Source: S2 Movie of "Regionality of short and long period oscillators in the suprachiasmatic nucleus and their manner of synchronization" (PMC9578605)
Source: S2 Movie of a paper on circadian rhythms in the rat suprachiasmatic nucleus (PLoS ONE, 2022; title left out).

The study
The authors culture brain slices from adult transgenic rats and record clock gene reporter rhythms, to compare different parts of the suprachiasmatic nucleus (SCN), the centre of the mammalian circadian clock. The SCN is a bilateral pair, one on each side of the third ventricle.

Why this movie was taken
It is the drug-treated case. A 150 µm horizontal SCN slice is cultured with 10 µM forskolin, an adenylate cyclase activator; separate control slices received vehicle (DMSO). The rats carry Per2::dLuc, a destabilized luciferase driven by the Per2 promoter, so brighter grey levels mean more Per2 reporter activity. The light is bioluminescence collected by a cooled EMCCD camera with long exposures. One panel; the number at lower right is elapsed time since recording began, from 0 h to 120 h over 121 frames, so about 1 h per frame. No scale bar is visible, and the rostral and caudal ends are not labelled in the frames.

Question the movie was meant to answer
With forskolin present, how does Per2 reporter brightness change over several days in different parts of the SCN, and how does its timing compare between them?
---

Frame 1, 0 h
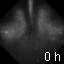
The slice holds both suprachiasmatic nuclei, each a network of thousands of neurons with its own molecular clock. In each cell CLOCK–BMAL1 drives Per and Cry transcription, and PER–CRY complexes later repress it, closing a loop of about 24 h. Neuropeptide signals such as VIP, acting partly through cAMP, keep the cells coupled, though regions can peak at different times. Because the luciferase is destabilized, light should follow recent Per2 promoter activity with only a modest lag. Forskolin raises cAMP directly, which can activate CREB and the Per promoters, so the experiment asks whether regional timing holds when this pathway is driven everywhere at once.

At the start, Per2 reporter activity is modest but already present on both sides. Two elongated bands, probably the nuclei, flank a dim midline zone, and each continues into a diffuse lateral patch, stronger on one side, with a small bright focus that could be a few highly active cells or tissue outside the SCN. A narrow midline strip also glows, possibly from cells lining the third ventricle. The two bands are similarly bright, but one frame cannot give clock phase, or separate a drug response from the effects of slicing.

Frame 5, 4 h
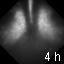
Neurons in both nuclei are now driving Per2 transcription hard, and the rise is uneven across the tissue. Reporter activity climbs only slightly in the first hour or two and then steepens, until the medial bands beside the midline are the brightest tissue. The two sides rise nearly together, so the left and right clocks are probably close in phase.

The far lateral tissue behaves differently: its small bright focus fades within about two hours, and the lateral patches reach a low near 2–3 h, then gain only a little while the medial cells surge. The outermost cells may therefore be later-phased, only now leaving a trough, or they may lie outside the SCN and be lit mainly by scattered light. The midline strip brightens more modestly, so the periventricular cells are also raising Per2 activity.

A rise over hours fits CLOCK–BMAL1 activation as repression lifts, but also cAMP–CREB induction by forskolin, and this slice alone cannot separate them. The lateral fading argues against a uniform drug or luciferin effect as the whole explanation.

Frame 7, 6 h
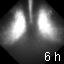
Neurons in both nuclei are still accelerating Per2 transcription, with no sign yet that PER–CRY repression is turning it down. At 5 h the strongest reporter activity sits in patches along the medial cells of each nucleus, and by 6 h these merge into a continuous active zone on both sides. The display is saturated there, so differences between these cells and the exact peak are now hidden.

Left and right still rise together, supporting similar phases, while activity falls off toward the lateral tissue, which gains far less. The active zone spreads outward from the medial cells, but this need not be a travelling signal: weaker or later-phased cells would also reach high brightness later.

The midline strip hardly changes while the nuclei surge, so the periventricular cells probably follow a different programme. This further weakens a slice-wide luciferin effect, but forskolin could still boost SCN neurons selectively if their clock phase makes the Per2 promoter more responsive to cAMP–CREB.

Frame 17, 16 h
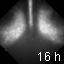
PER–CRY repression is probably now shutting Per2 transcription down, region by region. The active zone is widest around 9–10 h, then recedes, slowly to 11 h and faster after 13 h. The short-lived luciferase lets the reporter follow this fall, although saturation hides the true peak. With forskolin in the medium, high cAMP evidently does not hold the promoter on, though a fading drug response could contribute to the decline.

Cells at the end of each nucleus alongside the midline strip dim first, from about 9 h. By 16 h, activity remains in the opposite end and the lateral wings, with a grainy texture suggesting uneven activity among cells or clusters. The lateral wings crest around 11 h, so they look more like later-phased SCN tissue than tissue outside it, and their glow at 0 h may have been the end of a previous cycle. Both sides share this order, though one nucleus fades slightly sooner.

The midline strip lengthens inward between the nuclei: its outer part holds a plateau from about 8 to 14 h and is starting to fade by 16 h, while its inner end is still brightening. Periventricular cells therefore seem to be active in sequence, with the inner ones peaking well after the nuclei.

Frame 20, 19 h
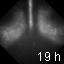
Repression now dominates in both nuclei: Per2 reporter activity drops steadily each hour, losing about 40% of its 16 h display brightness in the central zones. The fall takes hours, probably slower than destabilized luciferase alone would decay, so transcription is likely tapering or cells are shutting down at staggered times as PER–CRY complexes hold CLOCK–BMAL1 down. It also shows that any cAMP drive from forskolin is not enough to override the falling phase.

With saturation gone, the regional order is clearer. Cells at the end beside the midline strip are dimmest, while the opposite end and lateral wings fade last. In one nucleus the strongest remaining activity has shifted into the lateral wing; in the other, a medial patch still matches its wing, so the two sides are similar but not identical. Staggered local shutdown explains this without a travelling signal.

The midline strip now outshines the nuclei. Its outer part has begun to dim, while its inner end holds its brightness, so the innermost periventricular cells are probably the latest to peak.

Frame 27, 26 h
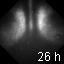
Both nuclei have passed their trough and begun a second cycle. Per2 reporter activity bottoms out around 20–21 h in the early-phased cells beside the midline strip and 21–22 h farther along the medial bands, then rebounds, slowly at first and steeply by 25–26 h. No new stimulus is indicated, so this self-timed return points to PER–CRY repression lifting and CLOCK–BMAL1 restarting transcription, rather than a one-off forskolin induction.

The cells that dimmed first recover first, while the lateral wings keep fading until about 24–25 h, their outermost parts to 25–26 h. For several hours neighbouring regions therefore move in opposite directions, which shows that a phase difference of about 4–5 h persists with forskolin present. The wings' residual glow resembles that at 0 h, supporting the idea that it was the tail of an earlier cycle.

Left and right restart nearly together, though one concentrates activity along a narrow medial edge and the other is broader and grainier, probably reflecting uneven cell activity.

The midline strip fades mostly along its outer length, losing over half its light since 19 h, while its inner end still glows almost as before, keeping the activity of periventricular cells shifted inward.

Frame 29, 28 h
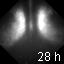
Medial neurons in both nuclei are now in the steepest part of their second Per2 rise, as expected when CLOCK–BMAL1 drives the promoter before new PER–CRY repression builds up. One nucleus leads slightly: its medial edge is already near the display limit at 27 h, while the other still shows separate active patches that largely merge by 28 h. A lead of about an hour could mean a small phase difference or simply stronger reporter output on that side.

Tissue just lateral to these zones has begun to brighten, though scattered light may contribute, while the outermost wings stay dim. The medial-first order thus repeats with forskolin present. The midline strip fades a little further, keeping the periventricular cells out of step with the SCN.

The medial zones looked similar around 5–6 h, putting the two rises roughly 22–23 h apart. This is only a rough cycle length, because saturation and amplitude changes affect when that brightness is reached.

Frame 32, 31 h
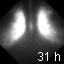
Later-phased neurons are now joining the second Per2 rise, as repression probably lifts region by region. The zone at the display limit widens each hour, outward from the medial cells and toward the end away from the midline strip. Each nucleus's midline-facing edge barely moves, so the spread is mostly real recruitment of lateral cells, not light scattered from brighter medial ones.

The lateral wings, dim at 28 h, brighten clearly by 30–31 h. They had turned at about 24–26 h, so they trail the early end, which turned at 20–21 h, by roughly 4–5 h, even after allowing for scattered light. This regional lag persists with forskolin present.

The nucleus that trailed at 28 h now has the longer active zone, reaching further toward the late end. The earlier lead was therefore local to the medial cells, not a phase difference of the whole nucleus. The midline strip dims slightly further, so periventricular cells stay out of step.

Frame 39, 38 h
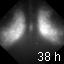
Repression is probably turning Per2 off again in the early-phased neurons while later-phased ones are still near their peak. The strongly active zone is broadest around 32–33 h; cells at the end beside the midline strip crest near 30 h and lose reporter activity from about 32 h, and the decline spreads along the medial bands and speeds up after 35 h. The lateral wings instead gain activity to about 36 h and largely hold it at 38 h. Such opposite changes indicate staggered local clocks rather than slice-wide loss of luciferin or forskolin effect. The wings now crest about 5–6 h after the early end, against 2–3 h in the first cycle, so the gap may be widening.

The nucleus that faded slightly sooner in the first cycle does so again: its medial cells are off the display limit by 38 h, while a medial patch in the other remains saturated. This could reflect phase or reporter strength.

The broadest activity recurs roughly 24 h after the first, but saturation limits this estimate. The midline strip keeps dimming, so its earlier rise has not yet repeated, leaving a periventricular rhythm unconfirmed.

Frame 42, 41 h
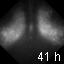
Repression has probably now spread to most of the SCN, with Per2 reporter activity falling in the lateral wings as well as the medial cells. The medial cells still lose activity fastest: the patch that was saturated at 38 h drops below the display limit by about 39–40 h and is mid-grey at 41 h. The wings decline more slowly, so activity shifts laterally. In the nucleus that faded sooner, its wing now outshines the medial band, while the other still keeps a medial patch about as bright as its wing, the same asymmetry as at 19 h.

This pattern returns after roughly 22–24 h, so regional order and left–right differences survive a full cycle in forskolin. The wings' grainier texture suggests that individual cells or clusters shut down unevenly, now seen through less haze from bright neighbours.

The midline strip barely changes, with no rebound like that around 16 h, so the periventricular cells may have damped, or their first rise may have been a transient response to culture.

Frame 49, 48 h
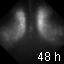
The early-phased medial neurons in both nuclei have passed a second trough and begun a third Per2 rise, probably because PER–CRY repression has decayed enough for CLOCK–BMAL1 to restart transcription. Their reporter activity bottoms out around 42–43 h, 45–46 h at the far end of the medial bands, and climbs steeply through 48 h. Meanwhile the lateral wings fade steadily without turning, so the phase lag survives another cycle in forskolin. Opposite trends in adjacent tissue again argue against a slice-wide change in drug or luciferin.

The medial pattern closely resembles 26 h, including the narrow, brighter medial edge in one nucleus and the broader, patchy band in the other. Both this match and the trough spacing suggest a medial cycle of roughly 22 h. The wings do not match as well: at 26 h they had already turned, but here they are still falling, more than 5 h after the early end restarted. Their cycle may therefore be longer and the gap between regions growing.

The small remaining midline focus fades as the nuclei rise, without having rebounded first, which favours damping or a transient early response in periventricular cells over a sustained rhythm.

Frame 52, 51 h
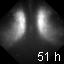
Medial neurons in both nuclei are in the steep part of their third Per2 rise, with CLOCK–BMAL1 probably driving the promoter before new PER–CRY repression builds up. Reporter activity climbs every hour. The nucleus with the narrow medial edge leads again, nearing the display limit around 50 h; the other still has separate active patches that brighten and partly merge by 51 h. This repeats the state of 27–28 h about 23 h later, so the lead is a stable local difference, whether in phase or in reporter strength. The rise remains strong, although cells beside the midline strip are already nearing a crest somewhat dimmer than their last.

The wings bottom out around 49 h and their outermost edges near 51 h, losing their small brighter patches, while tissue just lateral to the medial cells brightens, partly perhaps from scattered light. The wings have turned about 7 h after the early end did, compared with 4–5 h a cycle ago, so their lag in forskolin is lengthening rather than fixed.

The midline focus all but disappears, giving no support for a sustained periventricular rhythm there.

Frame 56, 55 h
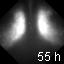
Later-phased neurons are joining the third Per2 rise while the earliest are already levelling off, so the centre of activity shifts along each nucleus. The zone at the display limit widens from the medial cells and extends toward the end away from the midline strip. At the opposite end, reporter activity stops climbing around 53 h and is slightly weaker by 55 h, perhaps the first sign of returning PER–CRY repression. Cells lateral to the medial zone brighten steadily, but the outermost wings gain only modestly, consistent with having just left their trough.

The nucleus that trailed medially at 51 h again has the longer active zone, as at 31 h about a cycle earlier, so the spatial order repeats. The timing does not repeat exactly: early cells have taken about 22 h from trough to trough, the wings about 25 h. Regions running at different periods drift apart, and that is what the lengthening wing lag suggests, perhaps because coupling across the slice is weak. Constant forskolin has evidently not flattened the phase differences, though without the vehicle slice it cannot be said whether it caused the drift.

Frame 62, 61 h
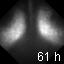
Repression is probably sweeping through the third cycle in the same order: early-phased neurons shut Per2 down while later-phased ones are still rising or at their peak. Cells at the end beside the midline strip lose reporter activity from the start of this interval. The edge of the brightest zone then retreats hour by hour toward the opposite end, as a gradient of local clock phases would produce without a travelling signal. The lateral wings meanwhile gain activity up to about 61 h, some 8–9 h after the early end crested.

The nucleus that faded sooner in earlier cycles drops off the display limit first again, while the other keeps a very bright medial patch. The medial cells repeat their 38 h state about 23 h later, but the wings crest about 25 h after their last crest, so the regions follow the same order at different periods.

In mouse SCN, cAMP/Ca2+-responsive promoter elements cycle daily and depend on VIP, yet forskolin with IBMX activated them without changing overall period or amplitude [PMC3666084]. If forskolin flattens that cycle here, which is not measured, the local clocks evidently run on, but less well aligned. The outer periventricular strip glows faintly again, far below its first peak, so a weak rhythm there is possible.

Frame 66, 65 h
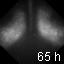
Repression has probably spread through most of the SCN for a third time, with Per2 reporter activity falling in both nuclei and the later-phased lateral wings joining the decline after about 62 h. Cells beside the midline strip have already reached their trough. Medial cells still lose activity fastest: the very bright patch at 61 h falls to mid-grey by 65 h, while the wings dim less and stand out as grainy clusters. In the nucleus that fades sooner, the wing now outshines most of the medial band; in the other, the medial patch roughly matches its wing. This resembles 41 h about 24 h later, so order and asymmetry have survived another cycle in forskolin even as the wings slip later.

The brightest patch loses only about a third of its display brightness in 4 h. That is probably slower than destabilized luciferase decays, again suggesting that transcription tapers or cells shut down at staggered times. The outer periventricular strip keeps its faint second glow as the medial cells dim, so it is not simply haze from them.

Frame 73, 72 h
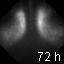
Medial neurons in both nuclei have passed a third trough and begun a fourth Per2 rise, probably as PER–CRY repression decays and CLOCK–BMAL1 restarts transcription. The turnaround is staggered even within the medial band: cells at the end beside the midline strip bottom out around 65 h, those next along near 66 h, and the far end of the band only near 69–70 h. Reporter activity then climbs steeply from 70 h. The lateral wings fade throughout and are still falling at 72 h, about 7 h after the early end turned, so after three days in forskolin the gap is at least as long as in the cycle before.

In the early and middle medial cells this trough follows the last by roughly 22–23 h, matching the earlier spacing. The nucleus with the narrow medial edge again leads, with a focus brightening ahead of the rest, while the other is broader and patchy. The same cells probably lead each cycle.

The periventricular strip dims as the nuclei rise. Added haze should brighten it, so a weak, damped rhythm out of step with the SCN remains possible, though the change is small.

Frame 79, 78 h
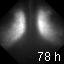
Clock activity is moving along each nucleus for a fourth time, with later-phased neurons raising Per2 transcription while the earliest are already levelling off. Cells at the end beside the midline strip brighten until about 75–76 h and then weaken slightly by 78 h, which may be the first sign of PER–CRY repression returning. Reporter activity meanwhile keeps climbing farther along the medial band and in the tissue just lateral to it.

The wings dim until about 74 h and their outermost parts until about 76 h, so the wings reach their trough just as the early cells reach their crest. The lag at the trough is now about 9–10 h, up from about 7 h in the previous cycle and 4–5 h in the first, as expected if the wings run a longer cycle. The other nucleus no longer has a clearly longer zone of strong activity, unlike at 55 h.

Much of the active zone stays below the display limit this time. Peak activity is therefore probably declining, through weaker cell rhythms, looser synchrony or less luciferin, though the peak has not yet been reached everywhere. The periventricular strip shows no clear change.

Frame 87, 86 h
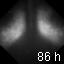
Repression is probably spreading through the SCN for a fourth time, with early-phased neurons shutting Per2 down while later-phased ones still rise. Cells at the end beside the midline strip keep losing reporter activity and are dark grey by 86 h, close to their trough. The strongest activity retreats along each medial band as the lateral wings gain until about 85–86 h, with their outermost parts still edging up. The wings thus crest 10–11 h after the early end, so regions that overlapped in earlier cycles now peak almost half a cycle apart, while the order itself persists after three and a half days in forskolin.

The narrow-edged nucleus, first to reach high brightness on the rise, also keeps its bright medial patch longer, while the other fades sooner. The lingering patch lies mostly farther along the band than the early focus, so it need not be the same cells; stronger output or a steeper phase gradient on that side could explain it.

The display-limit zone stays small and is gone by about 81 h, so the peak is lower than in earlier cycles. Weaker cell rhythms, looser local synchrony or falling luciferin could explain this. The periventricular strip shows no clear rebound.

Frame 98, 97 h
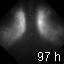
Medial neurons in both nuclei have passed a fourth trough and begun a fifth Per2 rise, probably as PER–CRY repression decays and CLOCK–BMAL1 restarts transcription. The turnaround is staggered again: cells at the end beside the midline strip bottom out around 87–88 h, those next along near 88–89 h, the far end of the medial bands near 92–93 h, and reporter activity climbs faster after 91 h. The early cells' spacing from the last trough is about 22 h, so lower peaks have not slowed them.

The lateral wings fade throughout and have not turned by 97 h, some 10 h after the early end did, so the gap is still growing. Around 90 h, falling wings and recovering medial cells are almost equally bright. A whole-nucleus average would therefore hide much of each region's rhythm.

The narrow-edged nucleus again develops a compact focus, the brightest tissue by 97 h. It lies at the early edge of the patch that lingered at 86 h, overlapping it only partly, so the cells that lead the rise are mostly not those that trail the fall. The periventricular strip shows no clear rebound.

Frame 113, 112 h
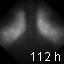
The SCN completes a fifth wave of Per2 expression while its regions drift toward opposite phases. With almost no saturation left, peak order is directly visible. Reporter activity crests around 97–98 h in cells at the end beside the midline strip, 99–100 h in the middle of the medial bands, about 104 h at their far end, and 110–111 h in the lateral wings. Early cells bottom out near 109–110 h, probably as PER–CRY repression peaks locally, just as the wings crest.

The wings bottomed out around 99–101 h, roughly 11–12 h after the early end, compared with 4–5 h in the first cycle. The lag has grown steadily each cycle, and scattered light is too small to explain it. Early cells repeat about every 22.4 h and wings about every 25 h, so order within a wave persists but a common period does not. Forskolin's constant cAMP drive may have loosened coupling between regions, though this slice alone cannot show that.

Only the narrow-edged nucleus's focus remains very bright, so peak output keeps falling. Weaker rhythms, looser synchrony or luciferin loss remain possible. By 112 h one wing resolves into grainy clusters nearly as bright as its medial band.

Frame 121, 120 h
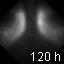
Early-phased medial neurons in both nuclei are well into a sixth Per2 rise while later-phased tissue shuts down, probably because PER–CRY repression is lifting in the first and building in the second. Cells at the end beside the midline strip have been gaining reporter activity since about 110 h, and the middle of the medial bands joins them from about 112–113 h. The far end of the bands falls until about 118 h and the wings fall throughout, so the peak of activity shifts back to the early cells. The narrow-edged nucleus forms its focus again, while the other makes a broader band, repeating the medial pattern of 97 h about 23 h later.

The rhythm has thus continued for five days in forskolin with its regional order, but not with one period: the wings have slipped later every cycle until they are close to antiphase with the early cells. The recent medial trough stayed mid-grey and was higher than earlier ones while peaks fell, so the swing is modest. Luciferin loss alone should dim trough and peak together, so drifting phases between and within regions probably contribute, with weaker cell rhythms also possible. Whether forskolin caused the drift needs the vehicle slice. The periventricular strip shows no clear rebound.

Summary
Each SCN neuron runs a feedback loop in which CLOCK–BMAL1 drives Per2 and PER–CRY later represses it; destabilized luciferase reports the promoter's recent activity. Both nuclei produced five waves of Per2 activity and began a sixth by 120 h. Within each wave, cells at the end beside the midline strip rose and fell first, then cells farther along the medial bands, then the lateral wings. Staggered local clocks explain this sequence without a travelling signal.

The regions did not share one period. Early-end troughs fell near 20, 42, 65, 87 and 109 h, a cycle of about 22.4 h; wing troughs fell near 24–25, 49, 74 and 99 h, a cycle of about 25 h, with intermediate tissue between. The wings' lag at the trough therefore grew from 4–5 h to 11–12 h, and by 110 h the wings crested as the early cells bottomed.

Peaks reached the display limit widely in the first three cycles and fell from the fourth, while medial troughs rose. PER–CRY repression and its release are inferred; only reporter light was recorded.

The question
The movie answers this largely. Per2 activity stays rhythmic for five days with forskolin present, in a reproducible early-end-to-wing order, but the regions run at different periods and drift apart. The fifth wave shows it best because little is saturated: crests fall near 97–98 h at the early end, 99–104 h along the medial bands and 110–111 h in the wings. Allowing for scattered light does not remove the drift.

The untreated slice filmed for the same study shows the same order, with wings peaking about 2 h late at first and 5 h late by the fifth cycle; its early end runs near 24 h and its wings near 25 h. The wider drift here, with a faster early end, is consistent with forskolin loosening regional coupling, but this is one slice each and not the vehicle control. In mouse SCN, forskolin with IBMX did not alter overall period or amplitude [PMC3666084], so the effect may be regional or specific to this preparation. Unlabelled ends prevent naming regions as rostral or caudal.

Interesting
1. The periventricular strip brightens from 0 h, and its activity then shifts inward: the outer part peaks near 13 h and the inner end after about 17 h, before fading by about 48 h. The outer part re-glows faintly near 60 h. No such strip is visible in the untreated slice, though slice level may differ. Mouse ependymal cells of the third ventricle show PER2 rhythms that damp within about 3 days [PMC2745382], so a damped ventricular clock or a forskolin response are both possible. Confidence in the fade is high, in a clock low. Ependymal markers and matched vehicle slices would help.

2. One nucleus repeatedly forms a compact medial focus (26, 48, 72, 97, 120 h), while the other makes a broader band. Confidence in the recurrence is high; its cause could be cell identity, local coupling or slice tilt. Single-cell imaging, VIP and AVP staining and more slices could separate these.

3. Regional drift makes the slice as a whole look nearly arrhythmic: by the fifth wave the summed light of one nucleus varies only about 1.2-fold, while its early end still varies about 2-fold. The untreated slice's whole-nucleus signal still varies about 2-fold. Confidence in the drift is high, in forskolin as its cause low to moderate. Vehicle slices, drug washout and surgically separated regions would test whether the periods are intrinsic and coupling is lost.

